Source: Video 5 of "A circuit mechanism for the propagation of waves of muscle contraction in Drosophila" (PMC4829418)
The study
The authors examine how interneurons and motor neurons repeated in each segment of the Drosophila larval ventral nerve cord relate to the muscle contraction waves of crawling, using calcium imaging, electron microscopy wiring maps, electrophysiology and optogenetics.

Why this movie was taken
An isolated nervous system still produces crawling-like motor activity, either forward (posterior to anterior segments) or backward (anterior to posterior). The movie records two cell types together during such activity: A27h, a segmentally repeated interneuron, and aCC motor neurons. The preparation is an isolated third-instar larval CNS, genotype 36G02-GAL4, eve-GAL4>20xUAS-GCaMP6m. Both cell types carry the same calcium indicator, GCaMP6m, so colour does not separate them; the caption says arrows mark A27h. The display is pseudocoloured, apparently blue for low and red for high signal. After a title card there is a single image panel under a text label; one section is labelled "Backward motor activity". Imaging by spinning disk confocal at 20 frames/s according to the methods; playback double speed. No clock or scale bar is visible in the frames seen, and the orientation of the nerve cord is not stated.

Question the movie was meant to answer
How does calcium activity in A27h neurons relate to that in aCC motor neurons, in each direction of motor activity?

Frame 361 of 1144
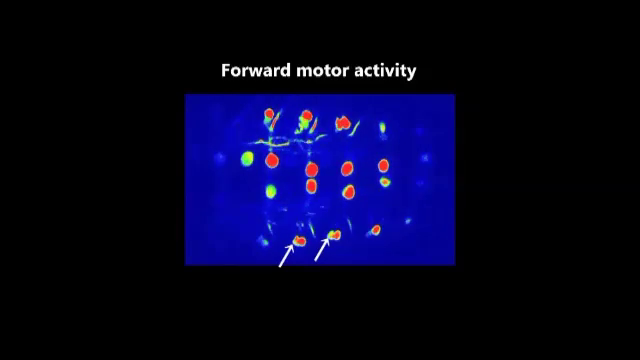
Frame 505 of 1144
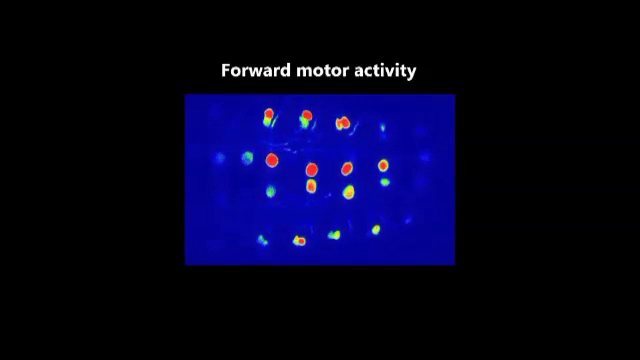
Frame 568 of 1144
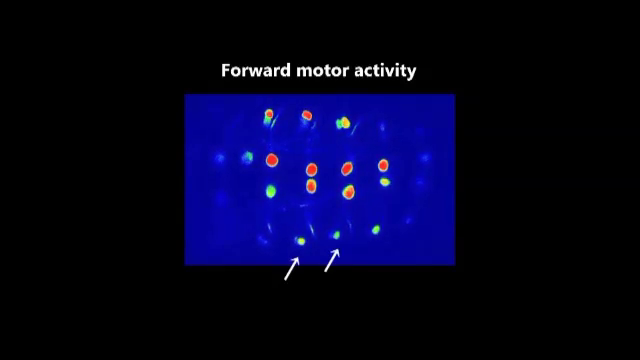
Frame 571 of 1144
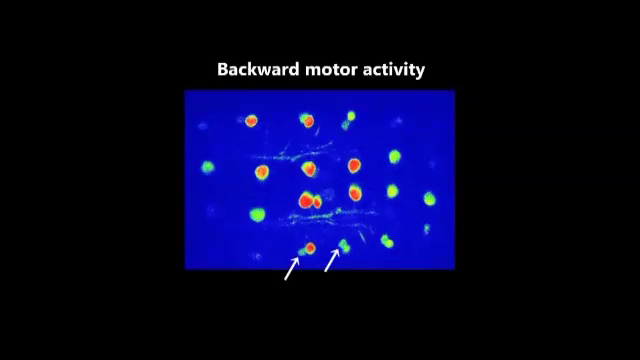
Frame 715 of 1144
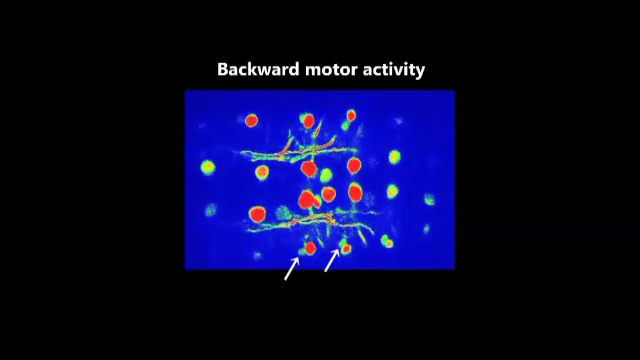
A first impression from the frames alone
The anterior-only step may be the start of a backward wave inside the forward recording. Seen: several anterior medial cells rise almost together, anterior oblique processes brighten, longitudinal neurites do not flare strongly, and A27h stays low. The labelled backward section starts its waves in a similar way, with an anterior onset, a hold, and only later a surge with neurites. Inference: this may be a backward initiation caught before it spread. If so, it supplies a control that the summary says is missing: the same A27h cells that respond in forward waves stay quiet during anterior-initiated activity. The clip ends before the event resolves, and the left-right stagger seen in backward onsets is not clear here.

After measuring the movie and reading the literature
Brief front-end burst leaves forward-wave neurons silent
Once, between forward crawling-like waves, front motor neurons of one isolated fly nerve cord fired together while the monitored forward-wave interneurons stayed silent; the paper's own plot shows the burst fading, as known "anterior bursts" do, and a forward wave coming next.

What could not be tested comes first: the uncut recording is unavailable, A5 and A6 are not plotted after the clip ends, and the thorax is out of view. The case rests on one event in one cord.

The isolated larval nerve cord makes forward and backward fictive waves, and the paper says the premotor neuron A27h joins only forward ones. The first reader saw front segments light up alone at the end of the forward clip and suspected a backward wave caught early.

The event is real. From frame 553-555, four of six boxed aCC positions in A2-A4 rise together; one of the others is saturated and one barely visible. Four of four A27h cells on the arrowed side do not rise, though all rose one wave earlier. Two of three ROIs on the other side blip slightly; one is explained by an adjacent bright process, the other I did not resolve. All six posterior cells fall, but at least three were falling already, so suppression from the front is not shown. It is not a cut: the rise is gradual, and the same measure finds the real cut at 571.

Is it a backward wave? The clip cannot say, since labelled backward waves take about 50 frames from onset to surge and only 17 are visible. Figure 6B can help. Its ten cell positions fit this cord to 1.6 pixels, but not the backward clip, and its B1 trace places the event at the same frame (times read by eye, not blind). There the burst humps once more in A2 and A3, fades within about four seconds without a delayed A4 peak, A27h stays flat, and the next full event is a forward wave. In the plotted segments, the start died.

This pattern is known. Isolated cords make anterior bursts that resemble backward initiation but do not propagate (PMC12088524), and earlier work saw anterior synchronous activity with no wave following (PMC4637366). Figure 2B3 shows a similar front-biased bump in another preparation. A head-sweep-like event remains possible but less likely, because both A3 cells rise together.

So the reader was right about the pixels and probably right about kinship with backward initiation, but no wave was seen to follow. The within-cord control is genuine for the arrowed side, and Figure 6B1 already plots it; I found no comment on it in the text. Shared backward generator and Pair1-type inhibition of A27h (PMC6097840) are inferences that nothing here tests. It is a tidy footnote, not a discovery.

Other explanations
1. True backward wave caught at onset (about 8%). For: in the labelled section about 50 frames separate anterior onset (647) from the surge (699-705), so the 17 visible frames cannot decide. Against: no delayed A4 peak, collapse, then a forward wave; A5/A6 unplotted.
2. Anterior part of a head-sweep-like asymmetric event (about 14%). For: such activity fills about 20% of recordings; thorax out of view; the strongest transient cell is on one side; A2 lower is too dim to compare. Against: both A3 cells and both sides' obliques rise together.
3. Failed forward wave or rebound (about 2%). Against: no posterior lead, no A27h, 67 frames after the last wave.
4. Splice, focus or gain artefact (under 1%). Against: gradual kinetics, continuous A27h traces, independently plotted figure. Opposite-signed changes help less than they seem, since part of the posterior fall is pre-existing trend.

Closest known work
Nearest: PMC4829418 (opened, source): same recording, event and flat A27h already plotted in Fig. 6B1, uncommented in passages read.
PMC12088524 (opened, passages): anterior bursts named and counted as abortive backward waves in 15 isolated cords; same motor pattern; no A27h in passages read.
PMC4637366 (opened, passages): anterior synchronous activity with no wave following; same pattern, no A27h in passages read.
PMC6097840 (opened, passages): MDN activates Pair1, which inhibits A27h; a possible cause of silence, but shown by optogenetics.
Left as new: only the explicit remark that arrowed-side A27h is silent in one spontaneous anterior burst.

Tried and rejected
Splice: negative at 551-555, and the same measure finds the real cut at 571. Posterior suppression: weakened, because at least 3 of 6 cells were already falling. My first labelling of (247,158) as A2 aCC: corrected after registration. Backward-section second A27h ROI rose 0.27, graded towards its bright neighbour (upper soma pixels about +0.06): read as mostly bleed, but true small recruitment is not excluded, and B2's A4 A27h also bumps. Event repeats inside the forward clip: only this 1 anterior rise without A27h. The p value in a check is not used. A literature search for A27h in anterior bursts returned nothing closer.

